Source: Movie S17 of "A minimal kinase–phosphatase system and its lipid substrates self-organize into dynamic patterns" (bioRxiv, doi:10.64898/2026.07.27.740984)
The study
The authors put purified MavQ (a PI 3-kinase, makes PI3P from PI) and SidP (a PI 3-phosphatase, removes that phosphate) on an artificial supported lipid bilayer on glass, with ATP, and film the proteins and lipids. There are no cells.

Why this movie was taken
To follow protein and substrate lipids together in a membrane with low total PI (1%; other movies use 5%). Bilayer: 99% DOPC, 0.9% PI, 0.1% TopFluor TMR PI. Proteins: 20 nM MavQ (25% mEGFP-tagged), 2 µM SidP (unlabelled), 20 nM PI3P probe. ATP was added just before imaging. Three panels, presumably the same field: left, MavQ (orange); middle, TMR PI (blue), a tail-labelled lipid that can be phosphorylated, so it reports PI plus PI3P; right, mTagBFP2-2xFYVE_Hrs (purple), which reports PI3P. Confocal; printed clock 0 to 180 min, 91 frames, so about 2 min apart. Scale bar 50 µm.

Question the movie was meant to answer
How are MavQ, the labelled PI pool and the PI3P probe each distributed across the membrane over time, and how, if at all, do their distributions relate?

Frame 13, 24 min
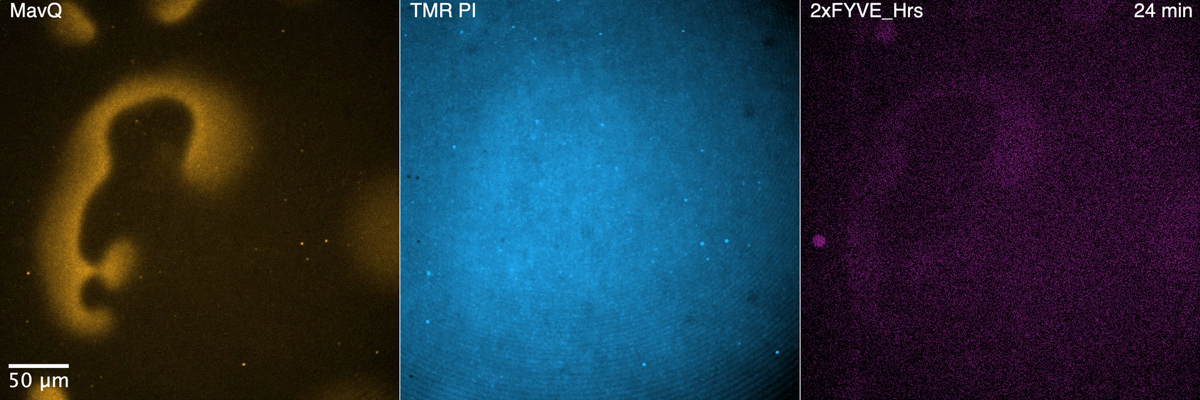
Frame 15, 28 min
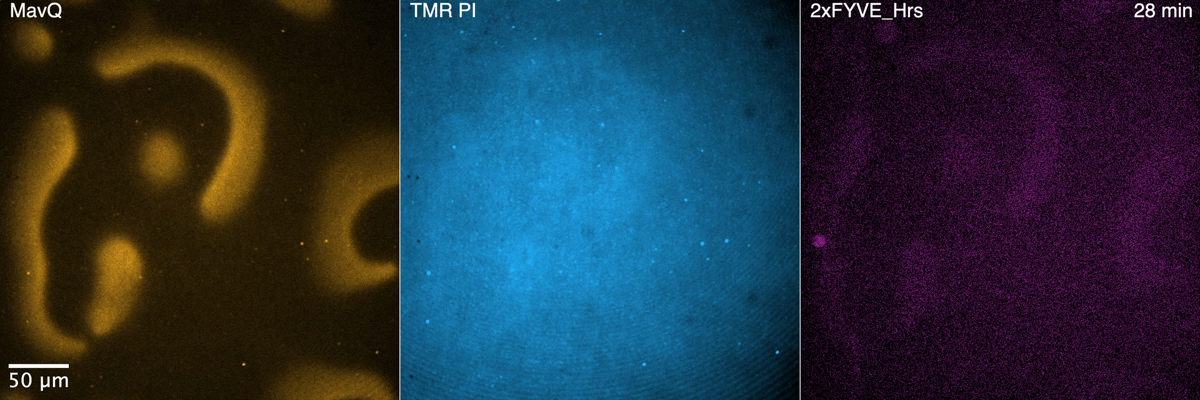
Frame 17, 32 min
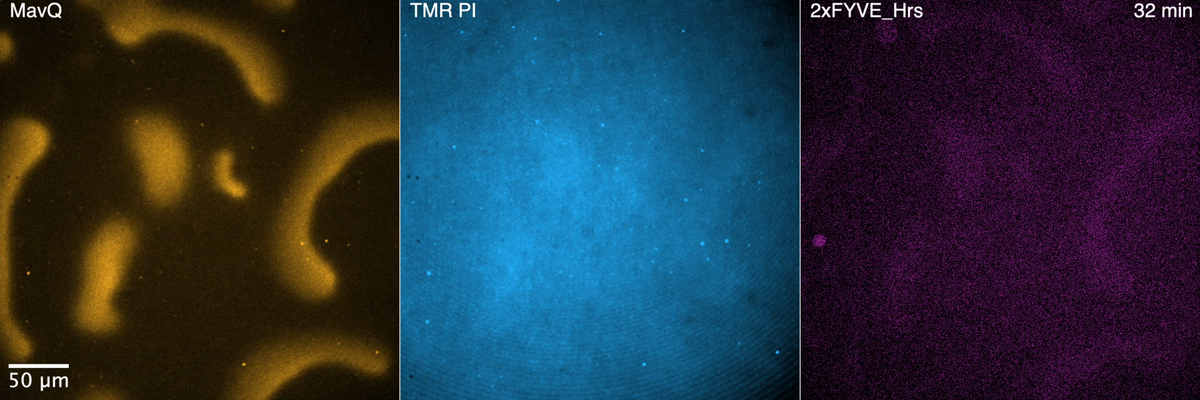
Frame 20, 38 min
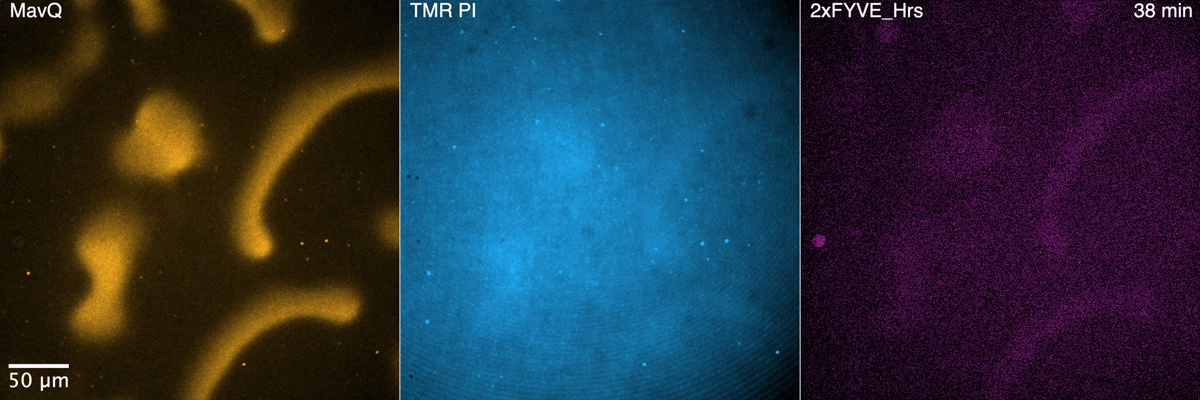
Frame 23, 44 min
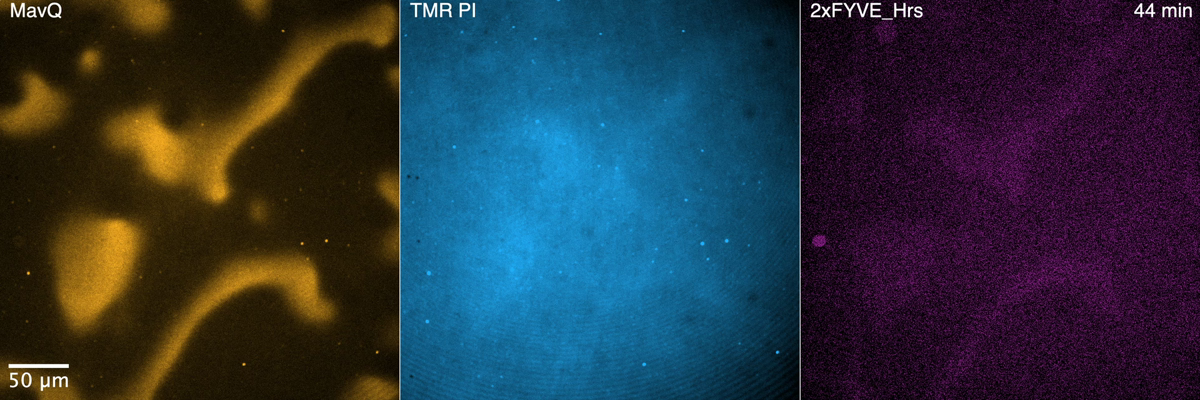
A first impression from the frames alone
Labelled PI/PI3P gathers beneath MavQ and travels with the pattern. Phosphorylating PI leaves the tail dye in place, so conversion alone should leave TMR PI flat. Referenced to its own pre-wave image, TMR PI was measured in the notes as about 5-9% brighter beneath moving bands and 11-12% brighter beneath the later domains. Large patches are also faintly visible by eye, for example at 36-44 min. The brightening leaves when MavQ leaves. The summary reports the opposite sign, slight dimming, for TMR PC at low PI and for TMR PI at 5% PI. When substrate is scarce, the reaction may therefore transport its own substrate pool sideways, adding local substrate concentration as a slow variable that simple conversion models lack. Retention by binding to MavQ, SidP or the probe is inference.

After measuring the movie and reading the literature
Scarce substrate lipid gathers beneath the kinase pattern
When the membrane holds little of the lipid that the kinase works on, that lipid's label brightens by roughly a tenth beneath the moving kinase patches and travels with them, while other labelled lipids dim slightly there; the authors report this themselves.

Swapping a phosphate on PI's headgroup leaves the tail dye alone, so conversion by itself should leave labelled PI uniform. In Movie S17 it is not uniform. Against its own pre-wave image, TMR PI is about 5-8% brighter under the early bands and 10-13% brighter under later domains than in nearby MavQ-poor membrane. A regression that removes each pixel's and each frame's mean gives +16 to +19% per full MavQ range, and 87 of 87 frames are positive. Ratio maps show the bands. A stricter same-pixel comparison gives less, 2.5-7.6%, and few pixels late on. The first dim sheet, frame 8, shows almost nothing. Displayed percentages have an unknown black level.

The comparison movies decide the sign. Enrichment appears in 2 of 2 movies with TMR PI at 1% PI, S17 and the probe-free S16 (+15%). It is reversed in 4 of 4 others: TMR PC at 1% PI (-3.6%), ATTO PE at 1% PI (-4.5%), and TMR PI at 5% PI in S12 (-5.0%) and S13 (-3.4%). One of 87 S12 frames, frame 5, goes the other way. This argues against bleed-through, probe trapping, illumination and a generic effect of protein on the dye. A brightness change specific to bound TMR PI stays open, because lifetime, FRAP and dark-MavQ data do not exist here. Retention by binding is therefore inferred, not seen.

This is the authors' own finding. They state that at 1% PI a fraction of TMR PI colocalises with and tracks MavQ, contrast it with PC and PE, and name active concentration and transport of substrate. Fig. S6B plots this movie, Fig. 3F-H the others; Fig. S4 varies PI but shows only MavQ. Their model has a conserved lipid field drifting up the MavQ gradient, and patterns vanish at low drift. The 'slow variable' idea is thus already in their model, and this movie does not test it.

What is left is an effect size, which scaled and partly clipped heat maps do not give, and a timing lead. The pool trails MavQ by 0.44-0.47 frame in 2 of 2 movies at 1% PI, in all four directions of motion, while the PI3P probe leads by about 0.4 frame in 2 of 2. But TMR PC exclusion lags by a similar 0.39 frame, and cross-correlation gives only about 0.25, so a channel delay is possible.

Verdict: real, well controlled, already in the source paper.

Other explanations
1) GFP bleed-through into TMR: should be positive in S12, S13 and S18 too; it is negative in 3 of 3 TMR controls. About 2%, assuming like acquisition settings. 2) Brightening or FRET specific to protein-bound TMR PI, no density change: PC and 5%-PI controls exclude a generic effect only; lifetime would be needed. About 10%. 3) FYVE probe trapping PI3P: S16 lacks the probe and gives a similar slope. About 1%. 4) Illumination, bleaching, drift: fixed effects, high-pass, flipped nulls, drift at most 0.2 px. About 1%. 5) Conversion alone: leaves the tail dye in place and should be flat (established knowledge); contradicted in 2 of 2 movies at 1% PI. About 1%.

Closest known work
PMC13483921, the source preprint (read by its DOI): same system, movie and conclusion; what is left is the size of the effect (about 5-13%) and possibly timing. PMC9774185 (opened, passages): MARCKS-like protein sequesters PIP2 and raises its local concentration; same principle of a protein concentrating a lipid, but electrostatic, in cells, no travelling pattern. PMC6117030 (opened, passages): MinDE model; no lipid field in the passages read. PMC9470164 (abstract only): PIP5K cooperative PIP2 binding and dimerisation. The MinDE lipid-exclusion papers (refs 20-22) and PIP5K bistable patterns (refs 13, 28) are known only as the source describes them.

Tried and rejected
Bleed-through, FYVE trapping, illumination, bleaching and drift tested and rejected. Fixed channel shift rejected as cause of the lag; fixed channel delay not rejected. Late same-pixel comparison is weak (61 blocks). Frame 7 rejected because of illumination gradient. Depletion of the surrounding lipid could not be measured: bleaching, unknown black level, no absolute reference. Eight literature searches found no separate report on lipid transport in this system.

